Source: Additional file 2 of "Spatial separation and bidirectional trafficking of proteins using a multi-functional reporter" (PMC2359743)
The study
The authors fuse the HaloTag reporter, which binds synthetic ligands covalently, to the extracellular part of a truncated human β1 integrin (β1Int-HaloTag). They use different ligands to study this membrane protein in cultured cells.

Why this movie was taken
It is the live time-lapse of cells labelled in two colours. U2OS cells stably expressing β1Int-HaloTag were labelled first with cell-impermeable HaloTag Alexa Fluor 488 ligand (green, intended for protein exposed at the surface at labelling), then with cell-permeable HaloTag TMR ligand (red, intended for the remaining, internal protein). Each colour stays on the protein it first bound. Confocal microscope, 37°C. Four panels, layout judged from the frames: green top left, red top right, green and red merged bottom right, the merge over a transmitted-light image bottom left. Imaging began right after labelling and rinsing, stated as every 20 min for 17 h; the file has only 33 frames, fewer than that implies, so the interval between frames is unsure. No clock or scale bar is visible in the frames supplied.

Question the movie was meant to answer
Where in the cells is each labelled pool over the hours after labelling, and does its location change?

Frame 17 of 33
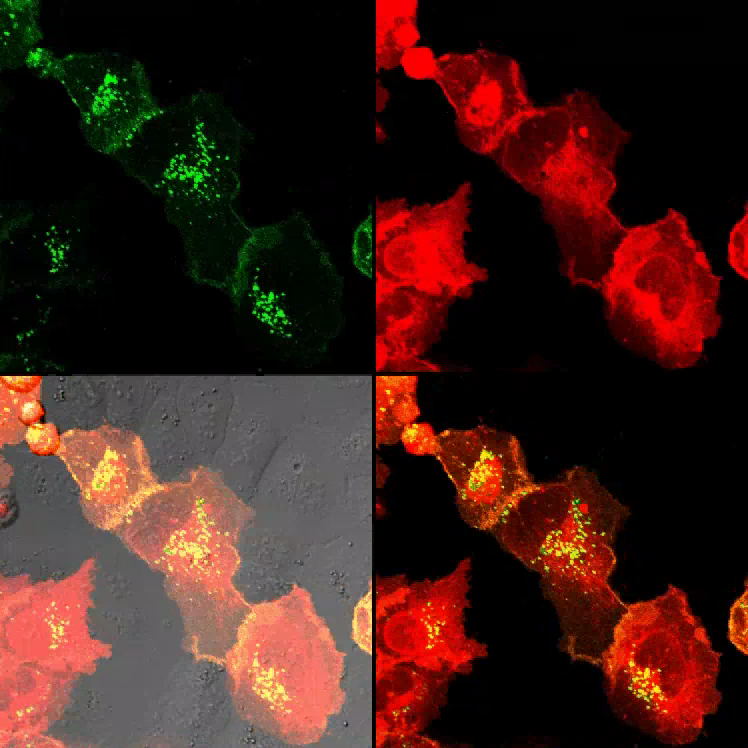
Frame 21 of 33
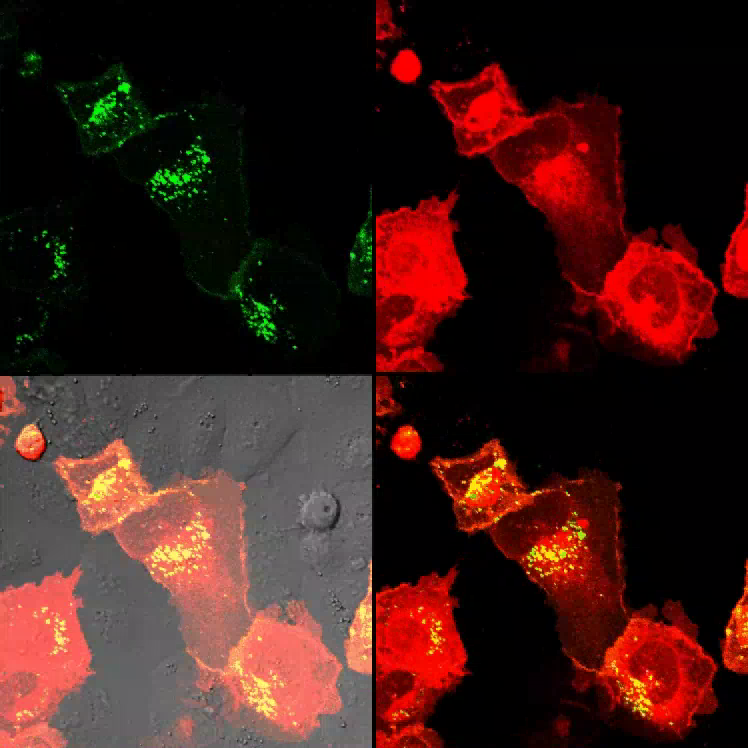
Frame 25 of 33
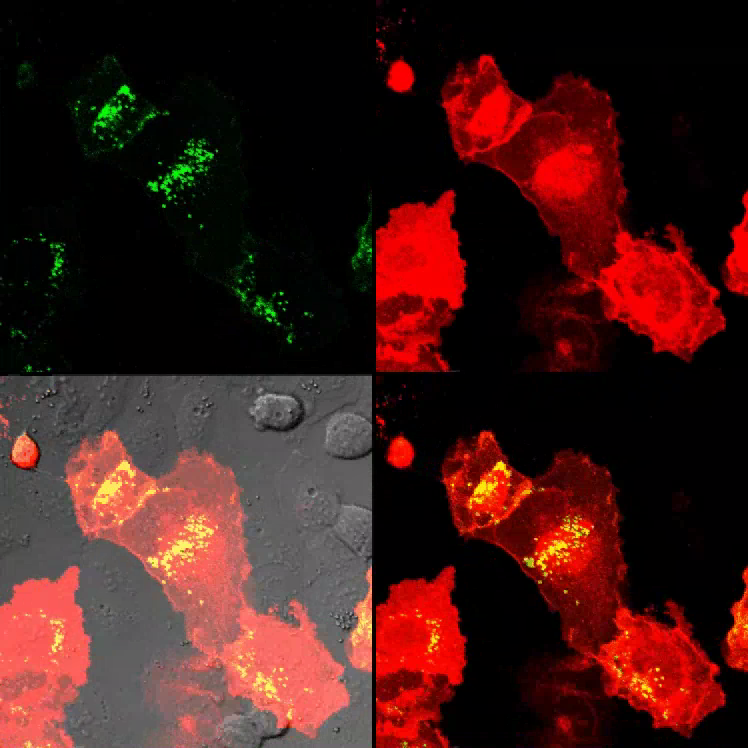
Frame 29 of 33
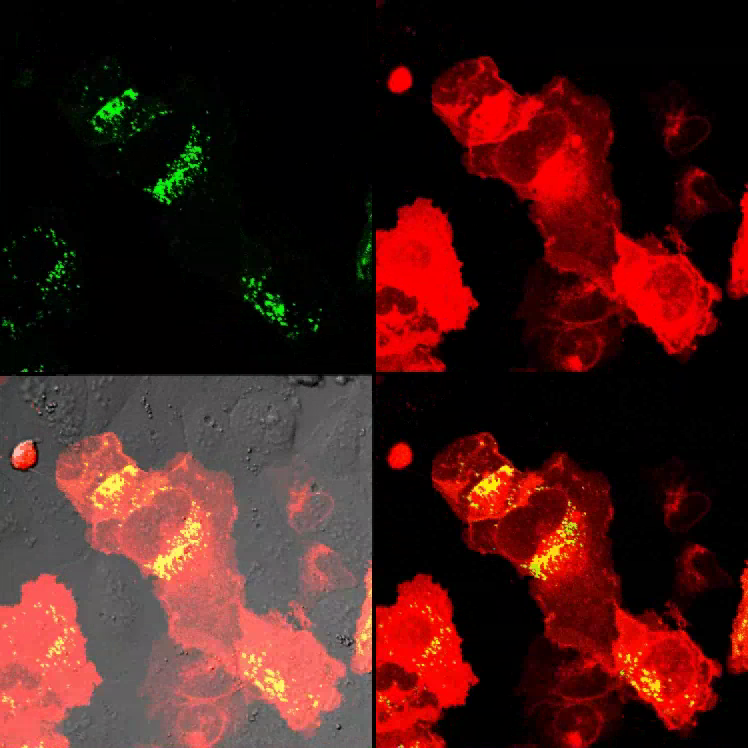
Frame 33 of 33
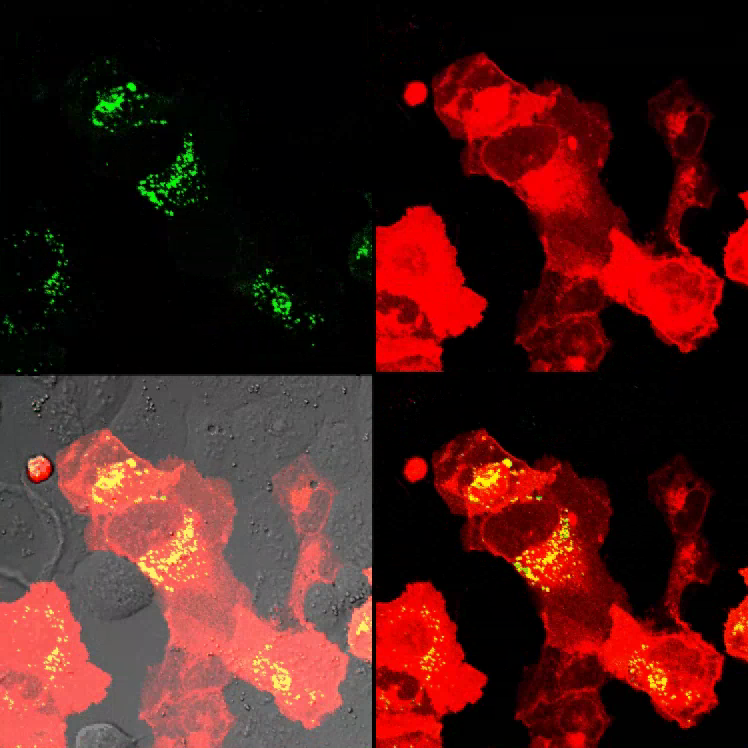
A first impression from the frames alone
Dark cells become TMR-labelled hours after labelling, and both pairs occupy sites where a dark cell had divided. Seen: a dark cell divides below the chain (frames 13-14), and faint TMR in a juxtanuclear patch and nuclear rims appears there from about frame 19. Another divides beside the middle cell (frames 20-21), and two cells there gain patches and rims from about frames 25-26, with margins lit by frames 30-33. No Alexa 488 is evident in either pair. Known: the bond is covalent and TMR ligand crosses membranes. Inference: ligand left in the cells or medium tags newly made integrin, and expression may switch on after mitosis. TMR is then not a closed pool. Dye released by the dying labelled cell, or transfer of labelled membrane, is less likely because rims and patches come before edges. Other divided neighbours stay dark, so the link to division is uncertain.

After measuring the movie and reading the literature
Some dark cells turn red soon after dividing
In one movie, two of six unlabelled cells whose divisions could be followed gave daughters that filled with red label a few frames later, most simply because leftover dye was still tagging newly made protein; why they began making it then was not tested.

What cannot be tested comes first: this is one movie with no blocker, no cycloheximide and no marker, so why the cells turn red is inferred.

The observation is real. The authors labelled surface integrin green, then the rest red. An unbiased search for red objects arising away from existing red finds two lasting places, the bottom pair and the right pair, both without green: two families, four cells. At the right, a dark cell with a vacuole is black in both colours for 24 frames, divides at frames 20-21, and the vacuole-bearing daughter gains red from frame 25, the neighbouring cell from 26; the vacuole was bridged by eye across mitosis and the sister is identified by position. At the bottom, a granular dark cell divides at frames 13-14 and its daughters gain red from frames 18-20. Signal beside the nucleus and round it precedes the edge.

That order is what a new membrane protein would show on its way out. For it to be red, unreacted ligand must have remained. This is documented in U2OS cells, where ligand left after repeated washes tags new HaloTag protein unless blocked (also). No blocker was used here. Figure 5b is compatible, with red still in the immature band at 12 h, but it lacks a loading control and red does not rise steadily. Figure 5d has one red cell with faint green, at a single time. The red pool is thus probably not closed in this movie; the paper does not discuss it.

The link to division is weaker. Both lit families had just divided, but only two of six readable dark divisions lit; four did not, one of them directly beside the lit pair. Two more were unreadable and one too late. I put the link at about 60%. If real, the plainest cause is transfected plasmid entering the nucleus at mitosis, known in U2OS with onset 2-5 h later and similar sisters. The lag here, about 80-190 min, only partly overlaps, and the line is called stable; a silenced insert switching on is the alternative. The movie cannot choose.

Against my reading: black levels are clipped, a small focus or gain step may fall near frames 23-25, and the bottom pair abuts bright cells. Flat remote controls, two separate onset times and absence of green puncta make gain change and membrane transfer unlikely.

Figures 1, 3, 5 and Additional file 1 were viewed. Verdict: real, not reported in its paper, ordinary in mechanism; a caution about long HaloTag movies rather than new biology.

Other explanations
Division is coincidental (about 40%): 4 of 6 readable dark divisions gave no red; a cell switching on at any time would pass its state to both sisters.
Weak label present all along and revealed by focus or gain (about 6%): black level is clipped and there may be a small step at frames 23-25, but onsets fall at frames 18 and 25, remote controls are flat, and the rise is over 50-fold.
Transfer of labelled membrane or debris (about 4%): the bottom pair abuts bright cells, but those hold green puncta and all new red objects have green mean 0.0; rims and patches precede edges.
Free dye trapped without HaloTag (about 3%): should affect many cells; readable dark areas stay at 1 or less.
Labelled cells migrating in or coming into focus (about 2%): vacuole and granules mark the mothers while dark; the faint bottom-edge object may be such a cell but is separate.

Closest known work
Nearest: PMC5613076 (opened). U2OS; newly synthesised Halo proteins bind fluorescent ligand left after repeated washes, blocked by unlabelled ligand. Same cell type and mechanism; differs in a nuclear protein and recovery in expressing cells.
PMC8776997 (opened). Transfected plasmid expressed only after mitosis in HeLa and U2OS, 2-5 h (median 150 min), comparable in both daughters. Same timing class and symmetry; differs in RFP reporter and known transient transfection.
PMC7255903 (opened). HaloTag blocker; residual trapped ligand named as a confound.
PMC5424313 (opened). Silenced reporters in cancer lines oscillate within a few divisions; no time-locking to mitosis.
PMC9157305 (opened). Review; transcription spikes at mitotic exit, including osteosarcoma cells.
PMC13618287 (opened by keyword only): no match. PMC5603536 (abstract only): not this effect.
Left as new: only that the source movie itself contains 2 such families, so its red pool is probably not closed.

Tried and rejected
Automatic vacuole tracking failed through mitosis and was reseeded by hand. The rise in mean red over the movie (29.7 to 71.9) was not used as proof of continued labelling, because saturation and redistribution could give it. Dark boxes near bright cells (left; 14-15 site late) rise through bright cells moving in and were not used as clean controls. No formal p value: undivided dark cells were not tracked individually. Gel read by eye only.

